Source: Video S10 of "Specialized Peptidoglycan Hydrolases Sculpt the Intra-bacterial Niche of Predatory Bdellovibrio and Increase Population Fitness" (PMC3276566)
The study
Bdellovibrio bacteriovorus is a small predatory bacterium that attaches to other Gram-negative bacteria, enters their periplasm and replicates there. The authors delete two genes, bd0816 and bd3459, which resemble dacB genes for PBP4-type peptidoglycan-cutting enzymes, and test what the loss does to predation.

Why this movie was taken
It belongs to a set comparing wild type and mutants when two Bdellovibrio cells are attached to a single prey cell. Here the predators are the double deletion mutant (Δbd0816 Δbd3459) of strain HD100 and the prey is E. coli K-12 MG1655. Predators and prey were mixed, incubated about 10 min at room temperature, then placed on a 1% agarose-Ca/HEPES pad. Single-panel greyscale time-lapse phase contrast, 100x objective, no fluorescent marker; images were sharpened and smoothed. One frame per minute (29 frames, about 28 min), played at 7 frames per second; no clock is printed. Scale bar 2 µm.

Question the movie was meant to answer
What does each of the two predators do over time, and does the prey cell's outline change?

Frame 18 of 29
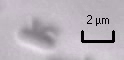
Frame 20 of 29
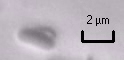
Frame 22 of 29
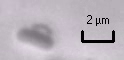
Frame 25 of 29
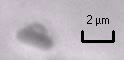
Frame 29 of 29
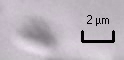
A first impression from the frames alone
An attached predator travels along its prey in two steps, starting as its partner disappears. Seen: the arch is nearly fixed until about frame 19, then shifts along the prey between frames 20 and 21. It holds for two to three minutes, shifts again at 24-26, then holds. Both moves go toward the side where the straight predator had stood and then past it, while the prey itself barely moves. Known: a committed Bdellovibrio normally stays at one pole-anchored site, although the species can glide slowly on surfaces and carries type IV pili. Inference: the partner's entry may have released or disturbed a nearby hold, or the cell may be crawling or pilus-pulling to a new site, perhaps toward the used pore. Passive drift or contact with the agarose is also possible. The timing is a single coincidence.

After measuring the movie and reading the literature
Leftover predator shifts and may swap ends
In one filmed case, after one predatory bacterium disappeared into its prey, the second one, first held by one end, shifted about one micrometre along the prey in two jumps and may have finished with its other end touching.

What could not be tested comes first. This is one event in one movie, with no pole label and one frame per minute. Cause, mechanism and the identity of the holding end are untested, and the image test for an end swap was mixed.

Two mutant Bdellovibrio sit on the same flank of one E. coli. A straight one stands about a third of the way along; a curved one is held near the middle with its other end free to the right. The straight one shortens over frames 17-20 and is gone as a separate rod. The caption says only one succeeds.

The movement is real. The bright window under the arch stays near 29 px from the left prey pole in frames 4-19, is 27 in frame 20, about 21 in frames 21-24, and 12-16 in 25-28. That is two jumps of about 0.5 and 0.4 µm, while the prey poles stay within about 2 px.

The first reader's account needs two changes. The curved cell was not still beforehand: its free end sank from about 17 to 13 px between frames 5 and 19, unevenly. Onset therefore precedes the partner's disappearance, although the sideways jump coincides with it. And the cell does not simply slide. At first the right end is clearly free; in frames 21-24 both ends look down; in 26-28 the right free limb is gone and the left tip looks free. The gap under that left tip is faint, and frames without a left limb sometimes give similar values, so the end swap is possible, not shown.

The simplest reading is a loosely held predator re-posing, as reversible attachment is known. Against this, it had been attached at least 19 min, near the usual time before mutant invasion. Gliding at a published 16 µm/h could supply the speed; pilus pulling, pivoting around a hidden hold, or replacement by another cell also remain.

It does not repeat in 0 of 5 opened movies turned up a second case. Only S7 and S9, both wild type, are clear comparisons: the second cell stays put in one and enters where attached in the other. There is no clear mutant control.

Figures 3, 4, S1 and S2 and the text count outcomes, times and shapes but not this movement. The nearest opened paper, PMC3983030, covers gliding on agarose and single-pole invasion. What is left is one unexplained re-posing, worth a faster, pole-labelled repeat.

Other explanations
1. Active gliding (about 12%). For: 0.4-0.5 µm within 1-2 min is compatible with a published mean of 16 µm/h, and cells glide bidirectionally. Against: jump-and-hold, contact by the ends only, and gliding starts after a period on agarose. Untested.

2. Pilus pulling to a new site or the used pore (about 8%). For: the left foot in frames 21-24 is at s about 12, where the straight predator stood. Against: it does not stay, and pili are at one pole only. Untested.

3. Pivot about one nearly fixed hold (about 15%). For: contact at s about 19-20 in frames 12-19 and about 21-24 in 26-28. Against: frames 21-24 show a bright gap of 16-22 grey levels at s 16-22, where the hold should be. Out-of-plane tilt could hide it. In this case there is no end swap.

4. Exchange for another cell, or the straight predator not having entered (about 12%). For: 1-min sampling; passing cells touch prey in other movies, and many loose curved mutant cells lie beside prey in Figure S1D. Against: intermediate poses and similar curvature in frames 20-28.

5. Drift or focus artefact (about 3%). Against: poles move about 2 px or less, the arch about 15.

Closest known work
PMC3983030 is the nearest (opened in passages): HD100 glides bidirectionally at a mean of 16 µm/h on agarose, invades only from the non-flagellar pole, attaches without pili; some long host-independent cells are predatory at both poles. Differs: not an attached predator moving on prey. What is left as new: one attached cell re-posing on an already invaded prey, possibly with a change of the touching end.
PMC3276566 (source, opened): same movie; outcome only.
PMC10225642 (review, opened in passages): reversible then irreversible attachment; same kind of explanation.
PMC11003981 (opened in passages): adhesin mutant that kills without entering; no relocation in those passages.
PMC4237445, PMC11055950 (abstract openings only): pili; epibiotic predator.
Seven of ten searches used; none returned a title or abstract opening on a second predator moving along prey.

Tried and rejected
Per-frame prey segmentation was contaminated by focus and attached cells; a fixed axis was used after checking poles. Arc-path lengths cut through the prey. Single-band limb peaks were ambiguous where the predators overlap. The left-gap test for end swap was mixed: 17 of 21 columns exceed the null 95th percentile, but frames 5-7 give similar values without a left limb, and I had left those frames out of the null. Sinking of the free end is not monotonic. S11 and S12 were not used quantitatively: passing cells, and the partner is unclear. Decoded frames in S7, S9, S11 and S12 include repeats (about 40 distinct of 114 in S7, 36 of 104 in S12), so frame numbers there are not minutes.

